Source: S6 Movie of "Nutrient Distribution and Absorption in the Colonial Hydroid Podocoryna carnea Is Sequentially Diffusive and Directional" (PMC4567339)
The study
The authors feed a single polyp in a Podocoryna carnea colony one artificial food pellet (egg white and brine shrimp homogenate) containing albumin conjugated to Texas Red. They then follow the fluorescence through the colony, whose polyps and stolons share a fluid-filled gastrovascular system, at several stages of colony development.

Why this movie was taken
It belongs to the work on mature colonies with reproductive polyps. It shows one reproductive polyp bearing multiple developing medusae, with no drug or genetic treatment mentioned. Single greyscale panel; brightness reports the Texas Red albumin label. The printed clock gives hours post-feeding (hpf) and runs from 03:00 to 07:00. The frame interval is not stated for this movie; related recordings used 6 frames per minute, and many file frames appear to be repeats. Scale bar 250 µm. The view orientation and the identity of the vertical band at the left are not stated.

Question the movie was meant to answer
Where does the food label appear in a reproductive polyp and its medusae, and does its distribution or brightness change over this period?

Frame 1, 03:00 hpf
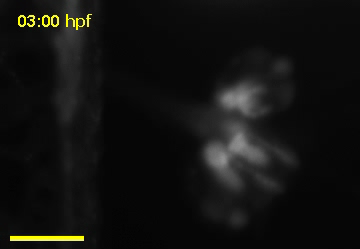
A reproductive polyp of Podocoryna buds medusae from its body column, and each bud's gut begins as an outpocketing of the polyp's gastrovascular cavity. In hydroids generally, feeding polyps break food down in the gut, and in this species contractions of the polyps, rather than cilia, are thought to drive the fluid through the stolons (PMC3743812, PMC4582120). Gastrodermal cells throughout the colony take up the products to finish digestion within the cell. A developing medusa therefore lives on food caught elsewhere, which enters its manubrium (the feeding stalk), radial canals and tentacle bulbs. The Texas Red albumin tests where that food ends up, although the dye reports the label's position, not whether the protein is still intact.

By three hours after feeding, the label has already reached the medusae and is far stronger there than in the polyp's column, which is only a faint shaft leading to the cluster. The buds hold it in lobes near their attachment and in elongated arms running outward, probably manubria and radial canals, while weaker spots at their outer ends may be tentacle bulbs. The dim band beside the polyp could be a stolon or another polyp. One frame cannot separate label in gut fluid from label inside gastrodermal cells; retention or movement over the coming hours should help.

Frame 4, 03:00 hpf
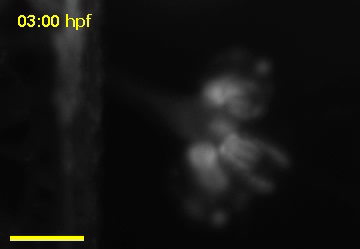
The reproductive polyp has probably shortened, drawing its medusae some 40-70 µm toward its base while the neighbouring band stays put. Its faint column now looks broader just below the buds, as expected when epitheliomuscular cells contract lengthwise around a fluid-filled gut. The clock has not advanced a minute, so this is muscular movement rather than growth, though bending or tilting of the polyp could contribute.

The medusae do not move as one rigid piece. In the lower distal bud, the narrow central wedge becomes a broader, streaked body flanked by two labelled arms, which fits a manubrium between radial canals. Its gut may have widened as polyp contraction pushed fluid into it, or the bud may simply have turned or shifted in focus.

The label stays in the same lobes, arms and outer spots, with no clear gain or loss. Such motion could help stir gut contents, but no flow between polyp and buds is visible here.

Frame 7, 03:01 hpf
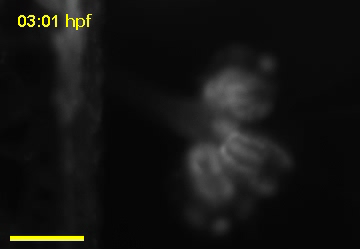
The medusa buds are swelling, most likely because the polyp's contraction is pushing gut fluid into their cavities. Their attachments barely shift, while the outer spots at opposite ends of the cluster move about 15-25 µm outward in different directions. That favours inflation over simple polyp movement, and is far too fast for growth.

As the buds open, the compact label in the bud nearest the polyp's base resolves into paired bright walls around a darker centre, and its neighbour shows thin labelled lines separated by dark gaps. If that centre is the gut lumen, the label lies mainly in gastrodermal cells lining it, with relatively little in the fluid, as expected after uptake. The gaps in the neighbour could instead be the bell cavity between manubrium and radial canals.

Peak brightness falls as the labelled tissue spreads out, so this probably reflects stretching and dilution rather than lost label. A shift in focus could also sharpen these outlines.

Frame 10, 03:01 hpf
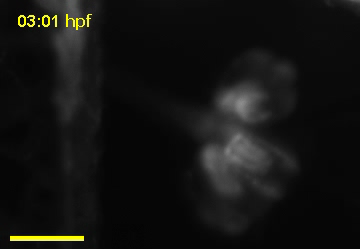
The polyp is probably relaxing and lengthening again, carrying its medusae about 25-40 µm away from its base within the same minute while the neighbouring band stays still. Its faint column looks narrower, as expected when a fluid-filled body extends, so the earlier shortening looks like one phase of reversible muscular movement.

The medusae also change shape or turn. In the bud on the far side of the column, label gathers into a compact core near the attachment, with a much dimmer dome beyond it. That fits a label-rich manubrium inside a weakly labelled bell. In the middle bud, the central streaks merge into a broad body, now separated by dark gaps from two thin arms, probably manubrium and radial canals.

The paired walls in the bud nearest the base blur into one lobe, and the label in the cluster is packed into a smaller, brighter area. The buds' guts are probably beginning to narrow as the polyp extends, the reverse of the inflation half a minute ago, although rotation or defocus could blur the walls too. The brighter core therefore need not mean new label arrived.

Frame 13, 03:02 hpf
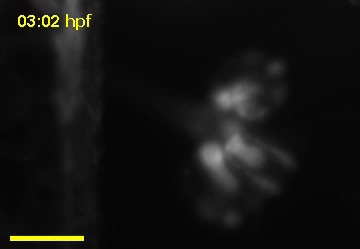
The medusa buds are probably emptying: their guts narrow and push fluid back toward the polyp, or they contract their own walls. Attachments stay nearly in place while the outer spots of the two end buds draw inward by roughly 30 µm. The middle bud's two arms shorten less, and its broad, pale-centred manubrium becomes a slim solid body. The lobe in the bud nearest the base narrows likewise. The buds are back in the closed state of two minutes ago, so one filling and emptying has taken about two minutes.

These narrowed guts look brighter, not dimmer, and the polyp's column stays faint. If most label were in the fluid, emptying should dim the buds or brighten the column. Label held in gastrodermal cells would instead be packed together as the walls close, which favours cellular uptake, although sharper focus could also brighten these structures.

The compact outer spots resemble tentacle bulbs. A faint patch now links the middle bud to the column, perhaps their shared gut connection, but no flow through it is visible.

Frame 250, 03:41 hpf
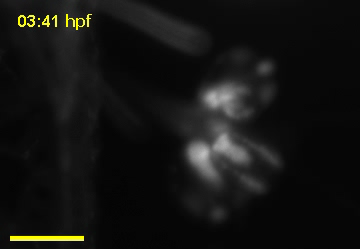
Forty minutes on, the medusae hold the label in the same tissues and are still pumping, once every 1.9 minutes. Each bud's gut opens within about 20-30 seconds and closes again over roughly a minute. Their current, closed state matches 03:02: slim manubrium, thin radial canal-like arms, compact outer spots. Averaged over whole cycles, label in the cluster has risen by about 13%, while the neighbouring band has not brightened. The medusae are therefore probably still taking up label, though dye released from self-quenching as albumin is digested would look similar. Repeated emptying has not washed it out, and paired labelled walls reappear around a darker lumen at each opening, which favours label held in gastrodermal cells.

The polyp also makes stronger movements than pumping. It leaned about 200 µm sideways from 03:07 to 03:13, and at 03:19 it withdrew nearly 300 µm toward its base within half a minute, probably by contracting its longitudinal epitheliomuscular cells. It re-extended most of the way in about a minute, but the buds still sit some 40 µm nearer the base. No trigger is visible.

A blunt, weakly labelled rod about 75 µm wide has just appeared beside the far bud, with a fainter one nearer the band; they are probably neighbouring polyps or tentacles. The band's upper part dimmed simultaneously, so part of it is probably a mobile polyp.

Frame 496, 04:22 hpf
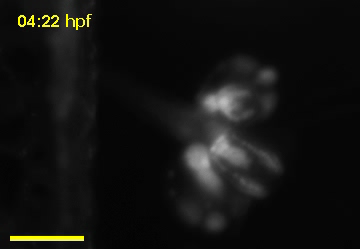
The medusae are still keeping their food label 40 minutes later, and their rhythmic pumping continues. In this comparable, nearly closed state the label occupies the same manubria, radial canal-like arms and outer spots. Averaged over cycles, the cluster has gained about 6% more signal, a slower rise than before, so label is probably still accumulating and certainly is not being washed out. The column has brightened a little too but remains faint, which again favours label held in gastrodermal cells over label in circulating fluid.

The order of events supports the polyp as the pump. It shortens first, its column broadening below buds that are still closed; within about 20 seconds the buds open, then narrow again as it lengthens. Contraction therefore probably drives fluid into them, although active bud muscle could help. When open, the middle bud shows two labelled arms meeting at its attachment around a separate central body, strengthening the reading of radial canals around a manubrium.

Both weakly labelled rods have gone, as expected of mobile neighbouring polyps or tentacles, while the band's straight edge has barely moved.

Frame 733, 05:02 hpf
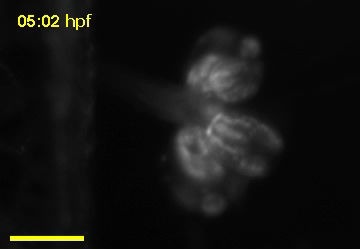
Five hours after feeding, the medusae hold more label in the same tissues and still pump. Cycle-averaged signal in the cluster has risen by about 9% since 04:22 and the column's faint signal by about half, so uptake probably continues and the column may share in it. The buds look dimmer now only because they are open; when they closed moments earlier, the manubria were brighter than at 04:22.

The latest opening adds evidence for label in the gut lining. As the polyp shortened, the bud nearest its base opened first, as a bright ring around a dark lumen, while its neighbours stayed compact. Fluid probably reaches the buds unequally or meets different resistance. The middle bud's solid manubrium has since separated into lengthwise streaks, probably gastrodermal folds that pack together on closing. Its beaded arms could reflect label in food vacuoles, though single cells are unresolved.

The polyp has also moved as a whole. At 04:26 it whipped some 230 µm to one side and returned within about a minute. It then swung more gradually about its base, leaving the buds 60-110 µm from their earlier place; this shift persists through the pumping cycle. A much brighter body, probably a neighbouring feeding polyp, came and went within about a minute.

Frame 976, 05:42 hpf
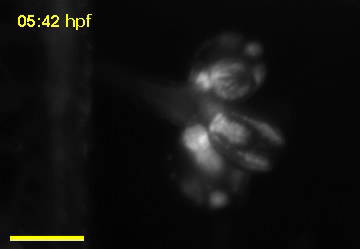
The medusae keep their food label in the same manubria, radial canal-like arms and outer spots at nearly six hours, while rhythmic filling and emptying continues. Net gain has almost stopped: the cluster's cycle-averaged signal dipped near 05:30 and is now only about 3% above 05:02. They look brighter and more compact now because their guts have closed; an almost identical state about two minutes earlier confirms this. The polyp keeps its 05:02 sideways pose.

Its quiet pumping has been interrupted several times. A far brighter, striped neighbour, probably a feeding polyp full of label, swept past the buds around 05:08 and 05:24, and the polyp swung away just after the second pass. At 05:14 it withdrew some 270 µm toward its base within half a minute and half recovered in the next. Contact may provoke such movements, but none is resolved at the withdrawal.

At 05:41 the whole structure instead stretched. The column became long and thin, and both end buds drew out into narrow, tapered shapes with their bulbs carried outward, then recovered within a minute. The bells may have contracted like a swimming medusa, or the polyp may have pulled them.

As the buds opened, several outer spots became labelled rings around darker centres, then closed into solid dots, as expected of hollow tentacle bulbs lined by label-bearing gastrodermal cells.

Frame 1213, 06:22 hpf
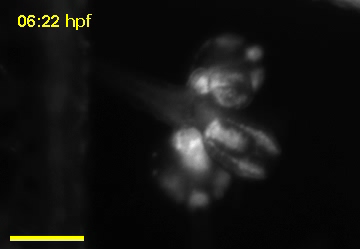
The medusae hold more food label more than six hours after feeding, in the same gut-lining tissues, while pumping continues. Cycle-averaged signal in the cluster has climbed again, by about 11% since 05:42, and the tentacle bulbs brighten with it; the column gains a little but remains faint. Washout is not evident, and renewed uptake is the simplest explanation, though some of the gain could come from digestion unquenching the dye.

The latest cycle shows how the pump runs. The polyp first shortened by roughly 25-60 µm while most buds stayed closed, then re-extended as they opened, and they closed again within about a minute. Brief shortening may pressurize the gut fluid before it enters the buds, with lengthening following; pressure itself is not visible.

At peak opening, the bud nearest the base revealed a round, dark chamber at its attachment, bordered by label. This suggests that the incoming fluid carries little label, though an overlying unlabelled structure could look similar. That bud has now turned, exposing three labelled spots around its outer rim, which fits tentacle bulbs spaced around a medusa's bell margin.

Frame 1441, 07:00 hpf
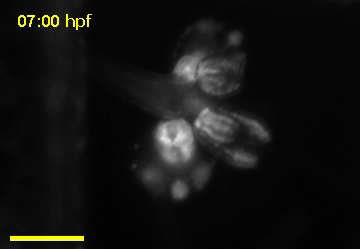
The medusae end the movie holding more food label than they began with, in manubria, radial canals and tentacle bulbs, and still pumping. Within each cycle, peak brightness swings widely, but beneath it the cluster's total signal has risen by roughly half since three hours, levelling off after about 06:40. The column's faint signal has more than doubled. The dark surround and neighbouring band dimmed meanwhile, so this is not a general brightening of the image. Continued uptake is likely.

At 06:40 the polyp withdrew again, by about 130 µm within half a minute, with its buds swollen open, and recovered within about two minutes. It is now in its ordinary short, broad phase, its buds 50-80 µm nearer its base, about two minutes after the same pose. Between these, it lengthened as the buds opened within about 20 seconds. The buds then began closing before the polyp shortened, so returning fluid probably widened the column.

In the bud nearest the base, the dark chamber reopened and is now shrunken between thick labelled folds. That favours a true lumen over an overlying structure, and label taken up by the gastrodermis. The middle manubrium's streaks are already parting, perhaps as refilling begins.

I probably erred in treating the far bud as one: a sharp dark boundary separates its basal lobe from the striped body, suggesting two overlapping medusae.

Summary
A Podocoryna reproductive polyp and its medusa buds share a gut cavity, so the buds can live on food caught by other polyps. By 03:00 the food label is already concentrated in what are probably the buds' manubria, radial canals and tentacle bulbs, while the column is faint. The same pattern lasts to 07:00 and grows brighter.

Throughout, the polyp pumps with a steady period of about 1.9 minutes. Its column shortens and broadens while the buds are closed; the buds then open within about 20-30 seconds, and close over about a minute while the column is long. Fluid is most likely exchanged between column and buds, but neither flow nor pressure is visible. Bud muscle may help.

Larger movements interrupt this: sudden withdrawals toward the base (03:19, 05:14, 06:40), sideways swings (03:07-03:13, 04:26), and at 05:41 a stretch that drew the buds into tapered shapes. The polyp soon resumes pumping each time. The cluster also shifts toward its base over the hours, partly because the whole field drifts about 40 µm the same way. The kymograph's late brightening mixes this shift with real gain.

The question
The movie answers it well for location and fairly for change. Label is concentrated in the medusae, in a central body, lateral arms and outer spots, with little in the column (03:00, 03:41, 05:42, 07:00). That distribution persists for four hours, but its brightness does not stay level. Averaged over pumping cycles, signal in the cluster rises by roughly half, mostly steadily, with a pause around 05:10-05:40 and a plateau after about 06:40. The column more than doubles yet stays faint. The background and neighbouring band dim over the same time, and the total does not follow the polyp's large movements, so brighter illumination or position is an unlikely cause. Slow turning of the buds could contribute.

Continued uptake is the simplest reading. Digestion of albumin can also free dye from self-quenching and raise the signal without new arrival. Uptake into gastrodermis is favoured by labelled walls around dark chambers (05:02, 07:00), but cells are unresolved. First arrival happened before recording, and intact albumin cannot be distinguished from labelled fragments.

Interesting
The medusae hold far more label than the column and keep gaining it hours after the meal. They may be strong nutrient sinks, with gastrodermis that takes up more protein; thicker or folded tissue could also explain the contrast. In the same study's stolon recording, bright plugs pass through the lumen soon after one hour and leave granular label in the walls, which fits uptake from passing fluid. I am confident of the contrast and the rise, unsure of their cause. Sections with label measured per gastrodermal cell, from feeding onward, would test it, as would repeating the feeding with a dye that does not self-quench.

The pumping persists for hours, suggesting a pacemaker in the polyp or colony-wide fluid oscillations. Stolons of colonies fed a day earlier pulsed more slowly, every 4-7 minutes (PMC4659590), which hints at a local or feeding-dependent rhythm. I am sure of the rhythm, not its source. Recording isolated polyps, or tracking column, buds and stolons together with particles in the fluid, would separate these.

Much brighter neighbours, probably feeding polyps, brushed past the buds (05:08, 05:24), and the polyp swung away after the second. Touching polyps during imaging would show whether contact sets off the swings and withdrawals.

The label is streaked in manubria and beaded in the arms (05:42, 07:00), which could mean folded gastrodermis with food vacuoles. I am moderately confident of folds, less so of vacuoles. Confocal imaging with membrane and lysosome markers, plus endocytosis inhibitors during feeding, would test this; a pH-sensitive or protease-activated albumin probe would show whether digestion occurs there.

